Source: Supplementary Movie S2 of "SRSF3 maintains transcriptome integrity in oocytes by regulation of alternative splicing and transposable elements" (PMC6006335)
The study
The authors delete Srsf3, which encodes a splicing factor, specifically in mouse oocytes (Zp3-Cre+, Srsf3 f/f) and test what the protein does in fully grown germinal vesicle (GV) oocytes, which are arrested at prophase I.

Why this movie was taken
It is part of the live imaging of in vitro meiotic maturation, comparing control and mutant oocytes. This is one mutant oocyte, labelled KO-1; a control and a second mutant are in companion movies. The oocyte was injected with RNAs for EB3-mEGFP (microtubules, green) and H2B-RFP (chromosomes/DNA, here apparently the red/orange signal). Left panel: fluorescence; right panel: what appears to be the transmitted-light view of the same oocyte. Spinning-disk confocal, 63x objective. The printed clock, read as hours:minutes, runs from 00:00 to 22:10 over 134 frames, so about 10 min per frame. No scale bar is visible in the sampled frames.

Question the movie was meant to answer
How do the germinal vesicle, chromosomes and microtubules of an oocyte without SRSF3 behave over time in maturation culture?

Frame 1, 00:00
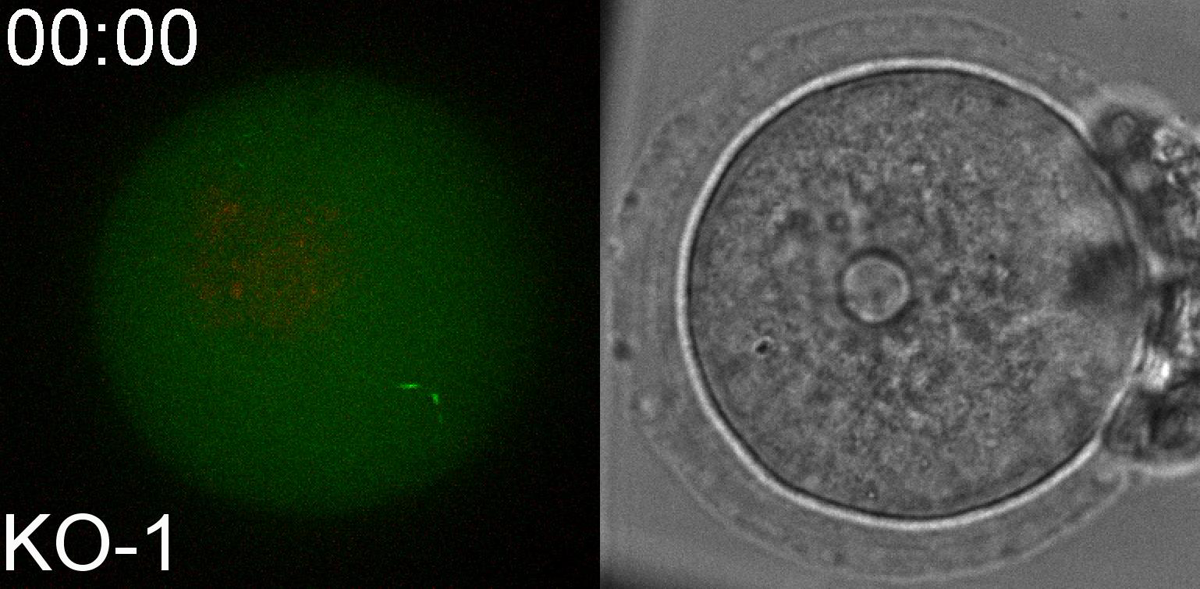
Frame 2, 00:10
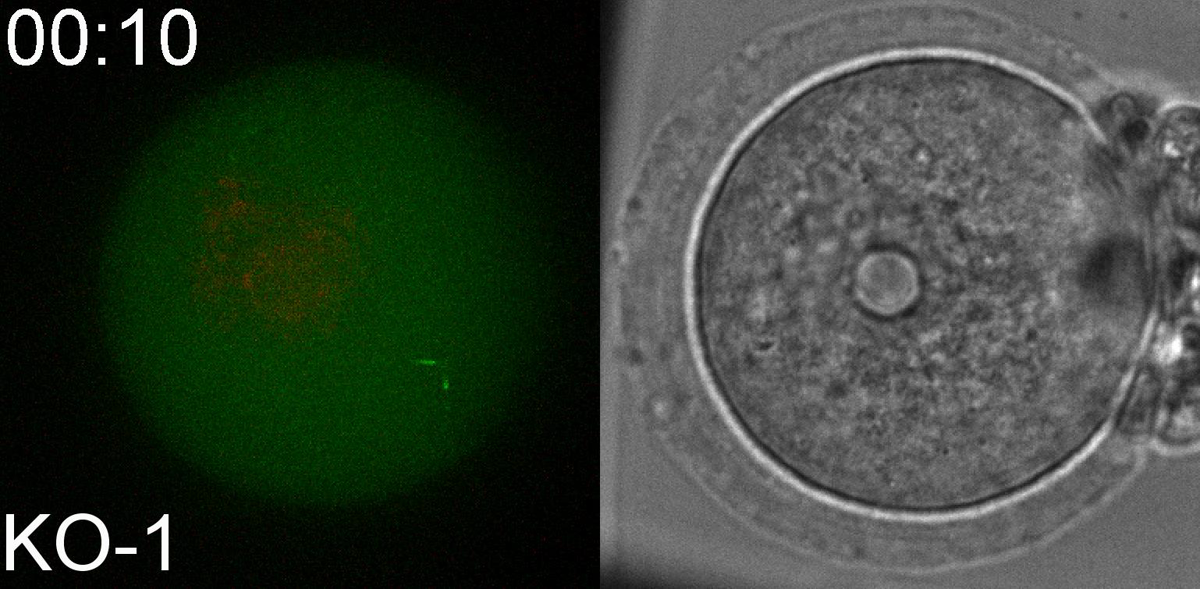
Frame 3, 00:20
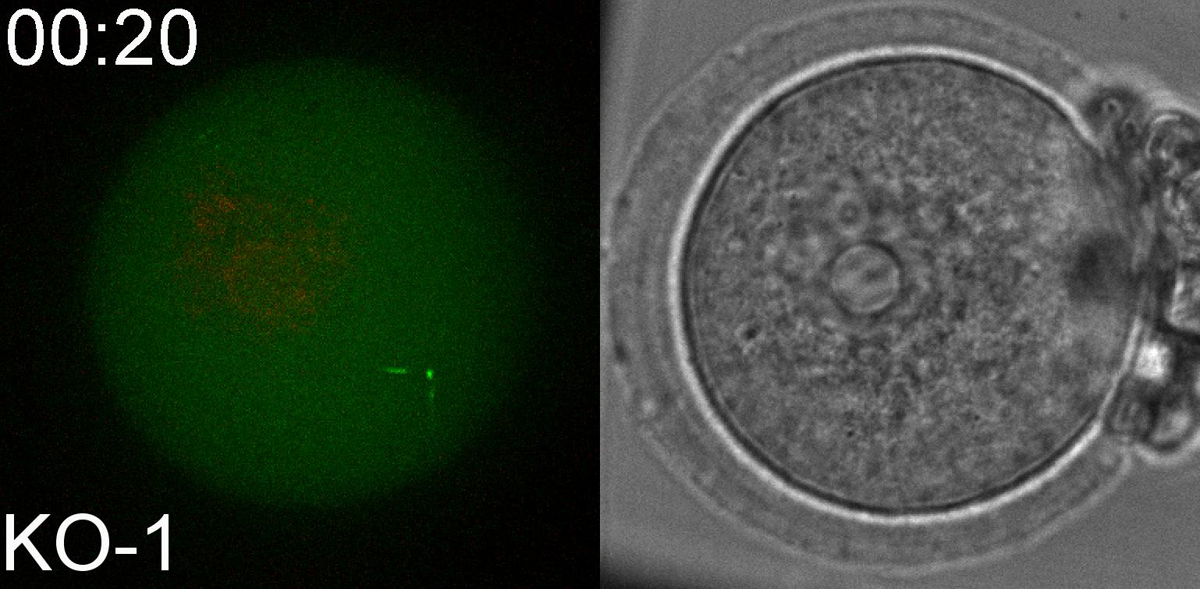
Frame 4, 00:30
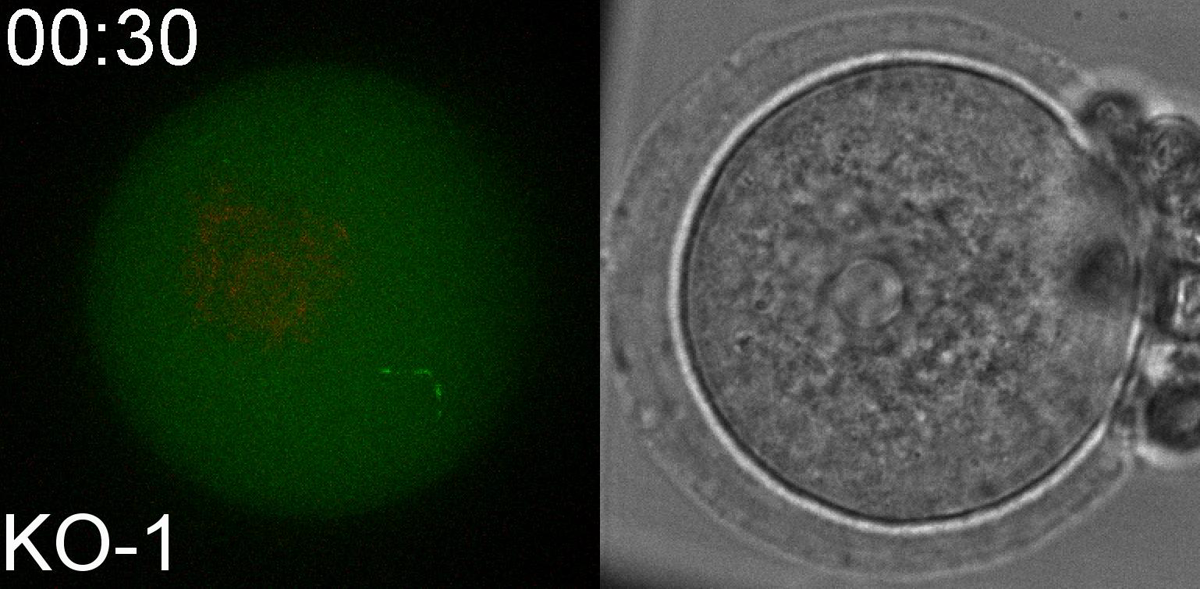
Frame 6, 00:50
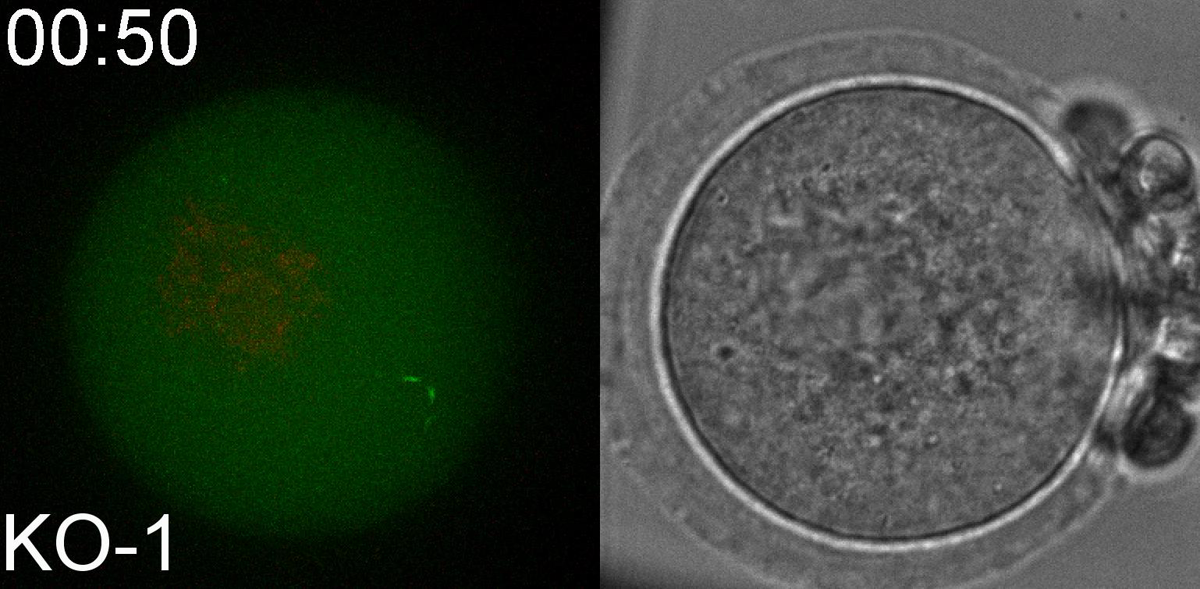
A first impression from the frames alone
The arrested nucleus drifts toward the middle of the oocyte while meiosis stays blocked. Seen: at 00:00 the H2B-RFP patch and nucleolus lie off-centre, toward the side away from the attached cumulus cells. By about 08:00 that sideways offset has mostly gone, and by 13:20 to 22:10 the patch is nearly centred on that axis, while an offset on the perpendicular axis remains. By eye the sideways shift is about a tenth of the oocyte diameter and mostly comes early. The oocyte outline and the cumulus side keep their orientation. Known: mouse prophase I oocytes centre the nucleus through an actin and vesicle based activity gradient. Inference: the cytoplasmic machinery that moves and holds the nucleus may still work without SRSF3, so the failure would be in the cell-cycle switch and not a general cytoplasmic shutdown. It would also be independent evidence that the cell is alive. The earlier notes did not track this. Roll of the oocyte is the main alternative.

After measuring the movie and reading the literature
Arrested egg nucleus slides sideways, centring not shown
In one mouse egg cell lacking SRSF3, the unbroken nucleus slid sideways by about a tenth of the cell's width over 22 hours, but its approach to the cell centre was no more than random wandering could give, and turning of the whole cell could not be excluded.

The deciding tests cannot be run here: the file has no z, and there is no actin block and no milrinone-held control. What follows concerns one oocyte in two dimensions.

The first reader saw the unbroken nucleus of an SRSF3-deficient oocyte move toward the middle. The sideways part is real in 1 of 1 off-centre arrested oocytes. The H2B patch goes from about -46 to -1 px along x, a tenth of the oocyte diameter, mostly in the first eight hours. The nucleolus, tracked separately, shifts the same way.

Centring is not shown. While x improves, y worsens, so the distance to the centre shrinks by only 9-13 px. A walk with no preferred direction, calibrated on the same nucleus, gives that much approach in 9-17% of trials, and the mean squared displacement after frame 25 grows almost linearly with time. In the last nine hours the distance does not fall. The nucleolus does come in early (40 to 23 px), the best point for centring, but then stays at 19-27 px, crosses the midline and ends farther out.

Whole-cell turning was checked. In-plane turning is 5-11 degrees and explains only about 7 px; a known rotation was recovered correctly. Out-of-plane roll stays open. The fastest movement falls when the oocyte jumps, focus changes and a cell arrives on the zona; the largest image changes are at frames 1-5 and 16-17. Later granule persistence limits roll without excluding it. The H2B area also falls by a quarter.

0 of 2 companion movies show centring, and neither is a fair test: KO-2 starts central and stays so until shortly before breakdown; the control breaks down by 00:40. KO-2 fits a nucleus being held centrally but does not test it.

The source shows this oocyte only at its first and last time points, as an example of no GVBD; no nuclear track appears in Figs 1, 4, 6, S1 or the text read. Delayed GVBD in 8/24 mutants already shows that the block is not a general shutdown. Pdlim7, actin-associated, is mis-spliced, so intact actin cannot be assumed. Off-centre nuclei moving inward over hours are established in normal oocytes (PMC7054987; PMC9424315).

Verdict: a genuine, modest sideways drift of ordinary kind. Retained centring machinery is an untested inference, about 12% likely.

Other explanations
1) Out-of-plane roll or settling as the main cause (about 30%). For: the fastest shift lies in the first 4 h; the largest image changes are at frames 1-5 and 16-17; outline jumps, a cell blob arriving at upper left, poor zona match at frame 7 (0.20) and cytoplasm correlation 0.1-0.3 there. Patch flow in frames 25-61 also shows the clockwise sense of turning, although its size is not reliable. Against: the cumulus keeps its side; later granule patches correlate 0.46-0.74 at 30 min against a decoy of 0.16, but most decay near the decoy by 8 h, so slow roll remains possible.
2) Active centring retained without SRSF3, the reader's mechanism (about 12%). For: nuclei and droplets centre over hours in normal oocytes; the nucleolus gets 40 -> 23 px early; KO-2 keeps a central nucleus. Against: approach not beyond the diffusive null (P 0.09-0.25), y offset uncorrected, no late approach, nucleolus moving out again (27 px), Pdlim7 mis-spliced.
3) GV shape or H2B signal change (about 3%): area falls about 25% and height from 173-181 to 124 px; biases the centroid, but the nucleolus shifts in x too.
4) In-plane rotation alone: excluded as the sole cause.

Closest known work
PMC7054987 (Colin 2020; opened; nearest): in prophase I oocytes oil droplets centre over hours, and Fmn2-null nuclei re-centre in about 5 h after Formin 2 re-expression. Same: hours-long movement in prophase I. Different: clear approach to the centre, many cells, Cyto D/Fmn2 tests, no SRSF3.
PMC9424315 (Cytoplasmic forces; opened): growing wild-type oocytes start with off-centred nuclei and centre them at the transitioning stage; force-dependent nuclear speckle (SRSF2) remodelling. Same: an off-centre nucleus moving inward is ordinary biology. Different: no SRSF3 deletion in the passages read.
Almonacid 2015 is known to me only as cited there; not found in the search, not opened.
PMC6006335 (source; opened): no positioning data found.
PMC5440411 (search snippet only): actin and GVBD.
What is left as new: one SRSF3-null oocyte with a sideways nuclear shift while arrested.

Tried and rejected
First nucleolus tracker mis-locked around frames 7-18; replaced. Integer-pixel patch flow is peak-locked; net sizes not used. Rotation chained at 80 min lag or on inner annuli disagrees by up to tens of degrees in the first 4 h; only the outer annulus is quoted. EB3 foci as fiducials: between frames 25 and 61 they turn clockwise about 15 degrees, more than the cytoplasm, while nuclear y is flat; mobile, so no rigid marker. KO-2 centroids after GVBD are unreliable. Diffusive null is calibrated on the same cell after frame 25, so its early-phase P values for net displacement only say that the early phase is faster, not why. The Fig. 1c bar looks inconsistent with normal oocyte size and was not used.

